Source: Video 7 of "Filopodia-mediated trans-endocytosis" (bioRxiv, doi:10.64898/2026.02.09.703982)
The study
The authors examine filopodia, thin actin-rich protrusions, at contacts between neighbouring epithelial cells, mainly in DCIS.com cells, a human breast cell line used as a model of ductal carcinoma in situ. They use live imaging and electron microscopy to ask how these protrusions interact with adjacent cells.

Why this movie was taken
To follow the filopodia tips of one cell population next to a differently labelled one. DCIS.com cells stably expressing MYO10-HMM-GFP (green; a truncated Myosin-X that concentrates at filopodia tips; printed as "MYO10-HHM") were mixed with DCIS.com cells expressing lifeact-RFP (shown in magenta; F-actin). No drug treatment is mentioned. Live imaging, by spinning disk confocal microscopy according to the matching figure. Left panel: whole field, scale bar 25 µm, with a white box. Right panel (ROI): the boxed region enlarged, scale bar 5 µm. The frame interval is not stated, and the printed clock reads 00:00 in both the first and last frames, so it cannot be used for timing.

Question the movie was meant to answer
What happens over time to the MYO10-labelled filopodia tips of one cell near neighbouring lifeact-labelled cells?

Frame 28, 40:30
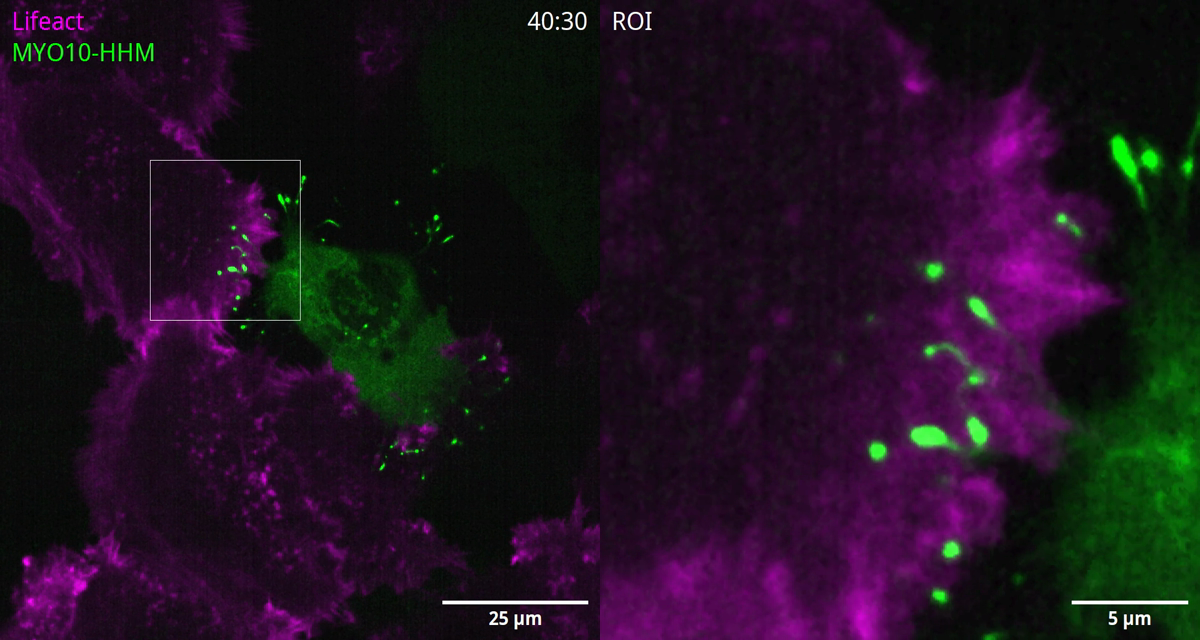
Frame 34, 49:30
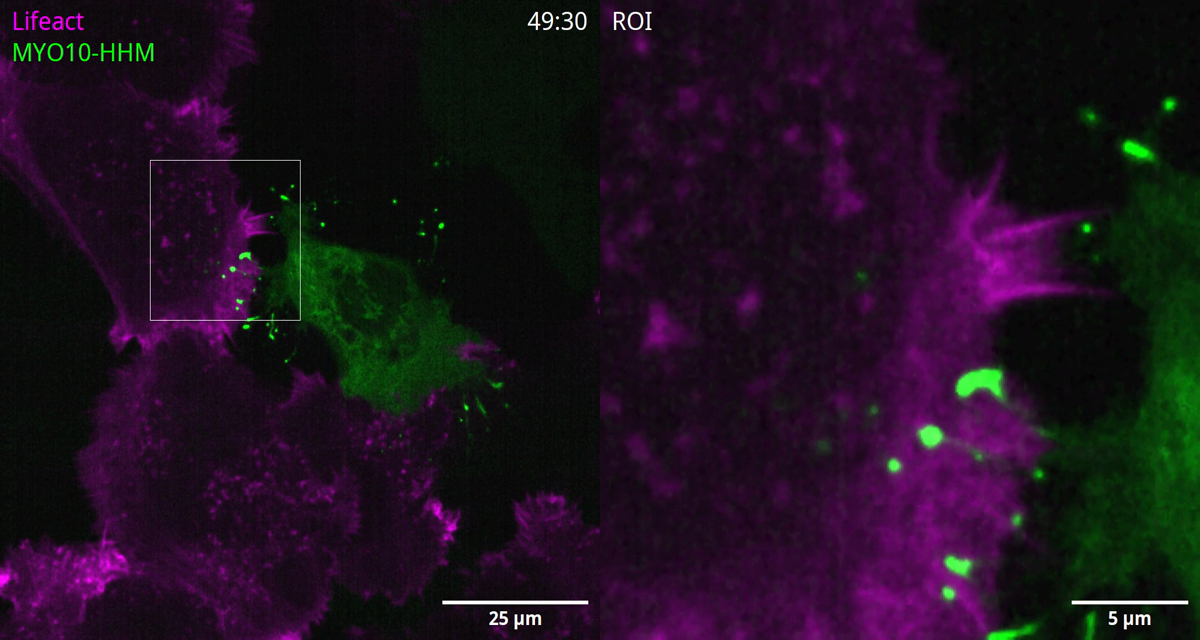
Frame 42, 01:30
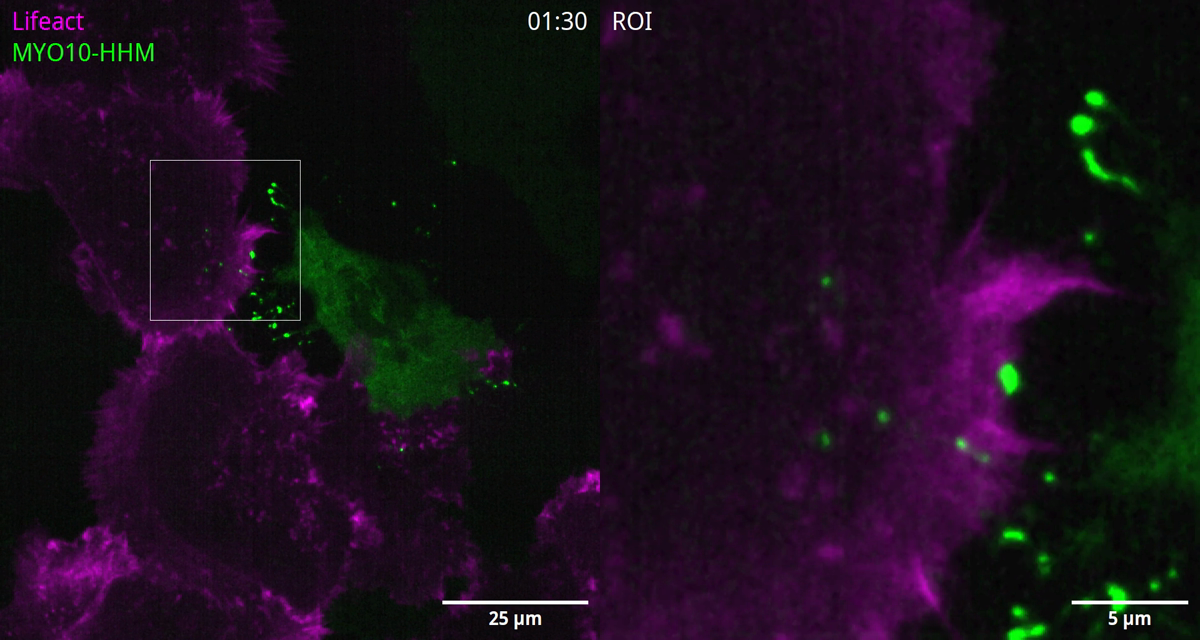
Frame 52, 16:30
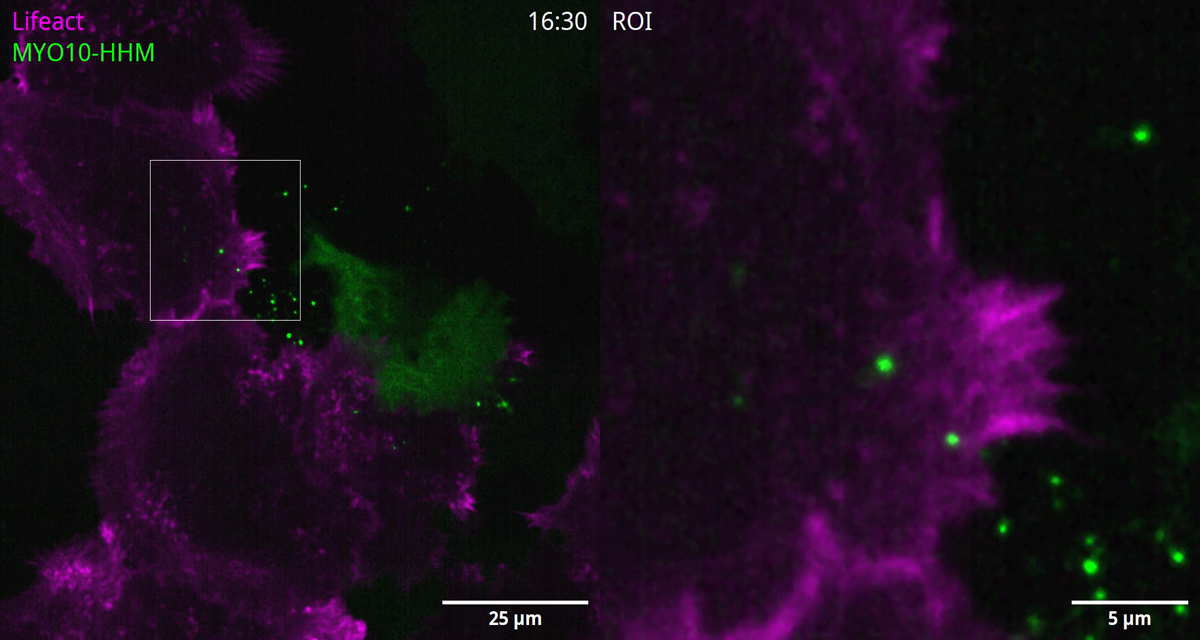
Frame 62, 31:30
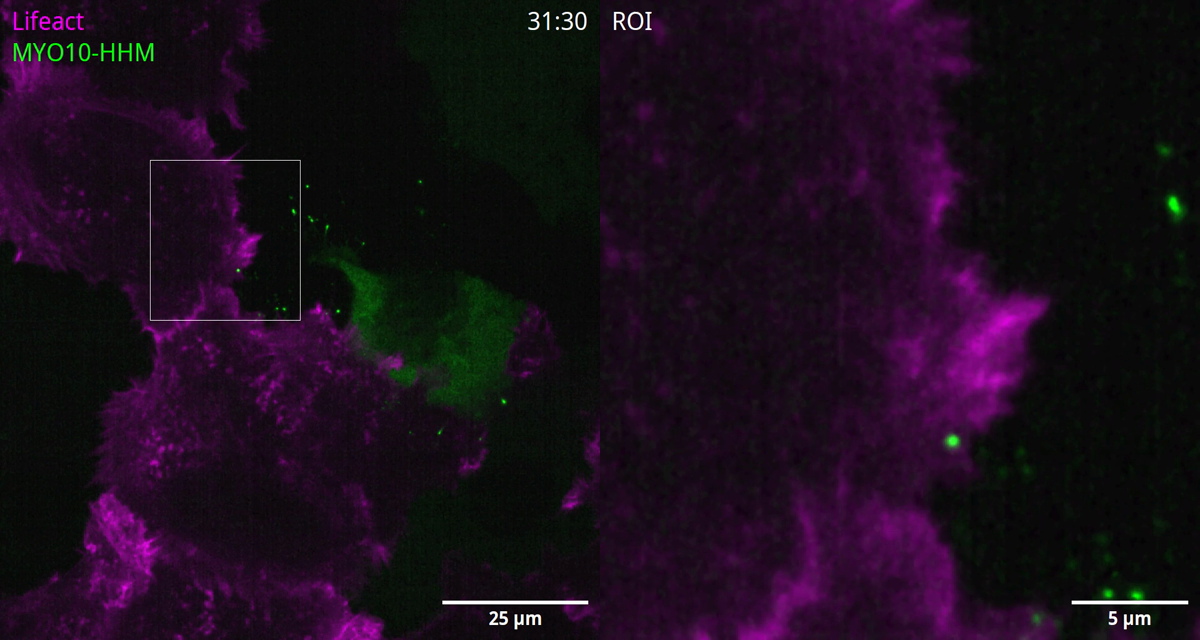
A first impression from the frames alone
The tip may lift out of the focal plane before it travels inward. Seen: in frames 44-46 the large tip turns into a dim, broad disc while the remnant a few micrometres away and the local actin spikes stay sharp. Because the blur is local, whole-stage focus drift is a poor explanation. Inference: the tip leaves the substrate plane first, as expected if a ruffle or cup raises it or it lets go of the matrix, and then moves inward. Release from the substrate could be the step that commits a tip to capture. Loss of motor from the tip would also dim it.

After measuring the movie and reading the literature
Captured filopodium tip drifts out of focus
One filopodium tip fades at its neighbour's edge, blurs while it is carried inward, and a sharp bright spot then appears where the blur was, so it probably changed height rather than losing its label; the movie does not show that lifting off the dish comes first or causes the capture.

What could not be tested comes first: this movie has no depth information, no readout of attachment to the dish and no recipient membrane marker. Whether the tip lifts off the substrate is therefore unknown.

A donor cell withdraws and leaves a large MYO10HMM-GFP tip against its lifeact-labelled neighbour. The tip's fading is real and local: its fitted amplitude falls from a saturated 319 in frame 43 to 96 in frame 46, while the remnant below it and one dot outside the cell stay sharp. But its fitted width does not grow in frames 44-46. The broad disc, sigma 0.42-0.57 µm, is in frames 47-51, during inward travel. The first reader was right about the local dimming and early about the broadening.

In frame 52 a sharp, nearly saturated spot appears 0.29 µm from the last disc position, and integrated signal rises from 19k in frame 50 to 78k in frame 53. A coincidental blob that close has roughly a 1% chance, though a faint smear beside it keeps a second object possible. If it is the same object, loss of motor or bleaching cannot explain the whole event. In one later interval, two puncta trade focus in place, although their dim states are close to background. I infer axial displacement for the disc in this one tip (80%). Upward is likely because fixed xz views show internalised tips above the basal plane.

The claim that lifting comes first and commits a tip to capture is weak. Of three tips followed, one shows a broad disc. The Fig. 4D tip starts inward bright and sharp and dims afterwards; tip 2 dims while moving and narrows rather than blurs. In the big tip, slow inward motion begins with the dimming, and loss of material at scission is an almost equally good account of frames 44-46. The neighbour's edge does withdraw to the tip in frames 42-43 and pass it again by frame 46, but no ruffle or cup is visible.

The preprint reports impact, scission and internalisation; I found no treatment of height over time. The nearest mechanism I opened is macrophage hook-and-shovel uptake. None of three other movies opened carries the tip marker.

The most economical conclusion is ordinary: captured material leaves a thin optical section as it enters a thicker cell. In this movie, disappearance of a tip should not by itself be read as degradation. Fast z-stacks with a membrane marker and interference reflection would settle the order.

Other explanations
1. Loss of motor or scission removes material first, defocus follows: about 40% as the main cause of the f44-46 dimming. For: flat width, smaller half-maximum area, a piece separates by f41. Against: integrated signal later returns to 68-78k, over half the clipped f42 value, if it is the same object. Motor loss alone for the whole event: about 5%.
2. Bleaching: under 2%; remnant and dot stay bright.
3. Whole-stage focus drift: under 3%; neighbours a few µm away stay sharp.
4. The f52 spot is a different punctum: about 15%. A faint smear beside it keeps this open. Then the recovery argument fails; local widening remains.
5. Material rides on the neighbour's top surface by retrograde flow: about 20%. About 0.9 µm/min at f46-47 would fit; not testable here.
6. A lamellipodium pushes under the tip: about 10%. For: the edge just below the tip starts to re-advance at f44-45, as dimming begins. Against: at the tip's own row the edge does not re-advance until f45-46, and no ruffle or actin cup is seen around the tip.
7. Display scaling or codec: unlikely; unchanged controls nearby. Codec combing affects magenta under saturated green only.

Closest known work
Nearest, opened in passages: PMC3791455, macrophages lift surface-bound bacteria when a lamellipodium slides underneath, then engulf them. Same: detachment before uptake, shown there with IRM and xz sections. Different: phagocyte and bacterium. What is left as new here is only that a neighbour-contacted filopodium tip goes out of focus around entry, in 1 tip, with no proof of detachment.
PMC6781437, opened in passages: live Eph/ephrin trogocytosis, clusters pinched off and internalised by the responder; no height step in the passages read.
PMC11257967, opened in passages: review; protrusion tips can be cut by pulling and vesicles taken up after binding the recipient.
PMC11473597 and PMC9023195: search openings only; migrasome reviews, uptake of released retraction-fibre vesicles.

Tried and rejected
Went against or failed to support the reading: a census of broad, dim blobs was contaminated by donor cell-body texture. Counts of spots with >3-fold peak drop in place were 8/34 inside, 4/19 edge, 11/39 outside (f42-60) and 24/131, 14/61, 17/52 (f30-60): no excess inside the neighbour, because live filopodia outside also move away, so the test does not discriminate. The whole-ROI actin index (0.008-0.009) was too coarse, and the whole-field index has no positive control, so the focus argument rests on the remnant and the dot. Tracking of tip 2 after f43, the Fig. 4D tip after about f31 and the lone tip after f31 jumped or became ambiguous and is not used. Lifeact under the saturated tip was discarded for codec combing. No published version of the preprint was found.

